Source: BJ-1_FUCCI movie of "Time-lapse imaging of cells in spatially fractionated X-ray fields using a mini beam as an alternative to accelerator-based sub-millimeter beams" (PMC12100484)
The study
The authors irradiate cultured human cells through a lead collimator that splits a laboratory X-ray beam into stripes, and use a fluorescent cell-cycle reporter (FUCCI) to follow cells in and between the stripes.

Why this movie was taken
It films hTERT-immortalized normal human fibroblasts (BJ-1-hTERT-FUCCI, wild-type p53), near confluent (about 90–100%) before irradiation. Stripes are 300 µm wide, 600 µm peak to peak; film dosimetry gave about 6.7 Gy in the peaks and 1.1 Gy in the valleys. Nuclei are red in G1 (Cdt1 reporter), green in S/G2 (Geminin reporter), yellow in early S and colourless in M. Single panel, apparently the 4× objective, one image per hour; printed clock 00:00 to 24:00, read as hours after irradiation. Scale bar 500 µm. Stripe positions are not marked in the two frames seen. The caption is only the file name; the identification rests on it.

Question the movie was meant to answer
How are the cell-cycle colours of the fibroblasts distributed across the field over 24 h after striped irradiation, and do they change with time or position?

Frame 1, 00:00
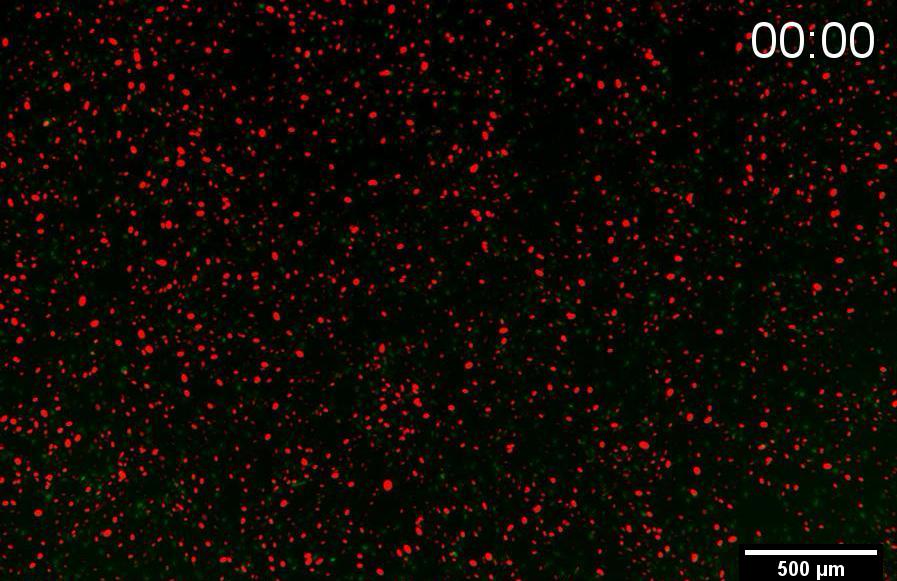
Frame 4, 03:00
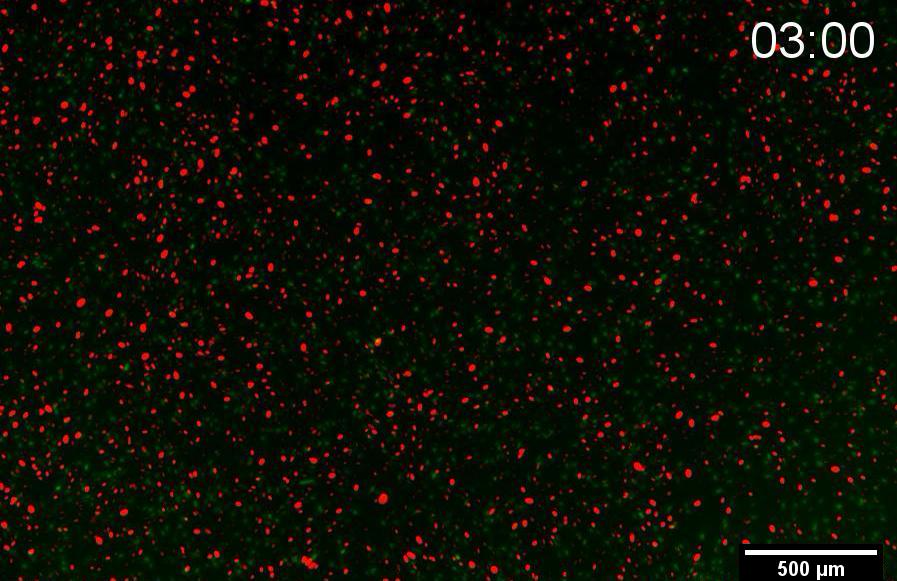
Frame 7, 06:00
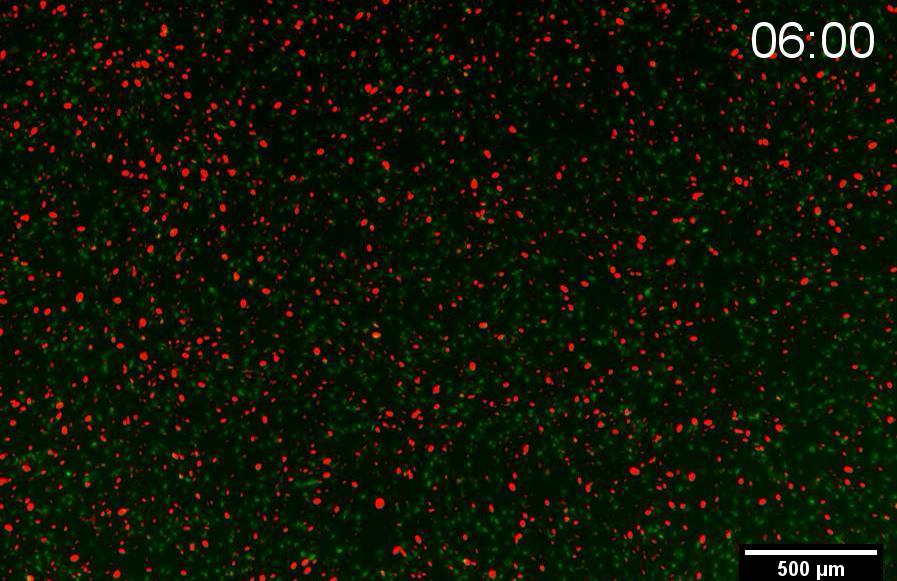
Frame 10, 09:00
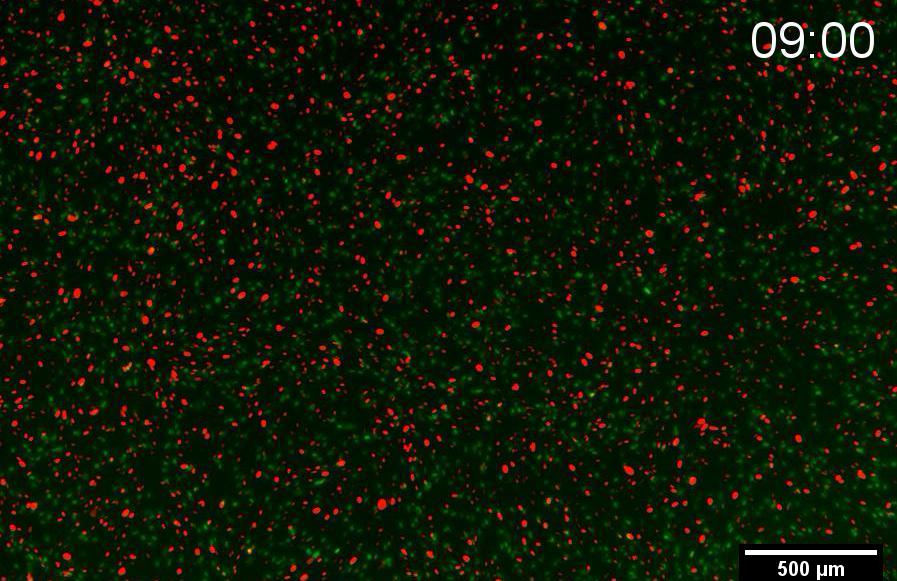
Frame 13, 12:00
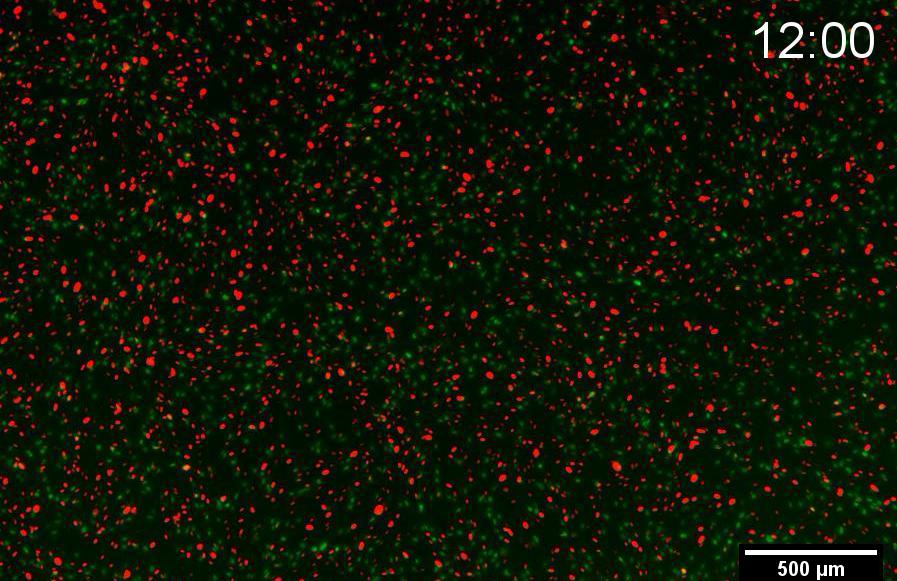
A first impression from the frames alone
The S/G2 wave seems to be fed by a large pool of cells with no detectable reporter, not by Cdt1-positive cells. Seen in frames: Geminin spots rise from about 190 to 1,100 by 10:00, while Cdt1-positive nuclei fall by at most a fifth and have recovered by 09:00. Convincing double-positive nuclei are rare. Established knowledge: this reporter should pass through a double-positive state in early S. Inference: several hundred nuclei in a sheet described as near confluent were below detection at 00:00. Early S cells are the simple explanation, but the number is large for a crowded, mostly G1-like sheet. Weak expressers, handling or temperature before filming, or reporter maturation could contribute. The apparent G1 fraction at 00:00 may therefore be badly overestimated.

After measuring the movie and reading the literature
Many green cells were already there, but dim
Fibroblasts that seem to turn green from unlabelled cells after irradiation were in good part already faintly green or red-and-green at the start, which the compressed low-power movie hides; a smaller truly unlabelled group cannot be ruled out.

Question. Do the fibroblasts that turn green (S/G2) in the first 10 h come from a large pool with no visible reporter, rather than from cells carrying the red G1 reporter?

What could not be tested. There is no DNA stain, EdU pulse or mock-irradiated dish, and cells cannot be followed: green positions lose memory within about two hours, as the authors also say. So no precursor was seen.

What is there. Green spots rise about threefold to eightfold depending on threshold and red nuclei dip by 17-19% and recover. Whole-field green counts are badly contaminated by compression rings around red nuclei: negative peaks are as common as positive ones at 0 h. The rise nevertheless survives in tiles free of red, which are only 11-16% of the field.

Why the inference is too strong. The movie hides what it would need to show. Green of ordinary 10 h brightness added to 906 red nuclei was called double positive in 43%, and 32% after recompression; half-brightness green at 300 random sites was found in 40% and 25%. The paper's 20x panels show what is missing: at 0 h, by eye, about 45 green nuclei, 30-45 orange, yellow or olive ones and about 150 red. At 8 h there are about 130 green, 11 double positive and 140 red. Double positives are common and decline as green rises, the normal FUCCI sequence. 'Not from Cdt1-positive cells' therefore does not hold for this field.

What goes against my reading. My first 8 h count was too low. With about 130 green, the net loss of double-positive and red nuclei covers only 30-45 of the roughly 85 new green ones, and labelled nuclei rise by about 40. Early-G1 cells, which emit no fluorescence, migration, refilled red and a 15% counting error could each fill the gap, but so could some truly reporter-negative cells. This is one field, perhaps another dish, with unknown display scaling. Recompression alone does not explain the loss of double positives; bright red over weak green does much of it.

Other movie. HeLa green rises while red varies without a net loss at 16 h, fitting known G2 arrest, not a discriminating test.

Nearest known. The source paper's Fig. 6 shows the cells without counting them. A short dim gap in early S is published for a related reporter.

Verdict. Counts partly confirmed. 'No detectable reporter' is mainly a property of this file; a smaller unlabelled contribution stays open. Worth keeping: the G1 share read from this movie at 0 h is too high. Low interest.

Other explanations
(1) Truly reporter-negative cells supply most of the wave: about 10%. For: about 40-55 of the roughly 85 new green nuclei at 20x are not covered by the net loss of double-positive and red. Against: double positives are common and decline as green rises; net losses are only a lower bound on flow from red, since early-G1 cells keep becoming red. A minor contribution is likely.
(2) Red G1 cells are the main source, with red refilled from early G1: plausible, overlaps with the best reading. For: red dip of 17-19%, early G1 emits no fluorescence. Against: no tracking evidence.
(3) Handling or medium change after irradiation raises S entry: a possible contributor, no control movie, not estimated.
(4) Display, focus or background drift creates the whole rise: about 5%. Background does wander, but local contrast in red-free tiles rises and so do Figs 5 and 6.

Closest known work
Nearest: PMC12100484 (opened), the same experiment; Fig. 6 shows the green rise and the double positives. PMC4202296 (opened, passages): HeLa-Fucci after 10 Gy, green accumulates to about 15 h; states early G1 emits no fluorescence and early S emits both; different cells, no hidden-pool claim. PMC11219882 (opened, passages): both reporters very dim for 1-3 ten-minute frames in early S, but with PIP-FUCCI in intestinal cells. PMC8657989 (opened, passages): HeLa-FUCCI in modulated fields, over 80% green at 12 h. PMC10958192 (opened, passages): original Fucci highlights G1-to-S. Left as new: only the check that this movie file undercounts double positives and dim green, a technical caution.

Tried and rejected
Back-tracking by stacking failed: two hours before, red occupancy at 5,707 green peaks was 0.224 vs 0.227 at random, but green occupancy was nearly random too (0.585 vs 0.513), so positional memory is lost and the test is uninformative. Whole-field low-threshold green counts rejected: negative peaks are as numerous. Yellow-ratio counts unreliable. My first 20x estimate of about 100 green at 8 h was too low; recount gave about 130, so I withdraw the claim that existing green plus double positives nearly cover the rise. The 4 h panel was not recounted. Extrapolating the 20x counts to the whole movie field is also withdrawn: it may be another dish with other display scaling. Searches found no paper with this claim.

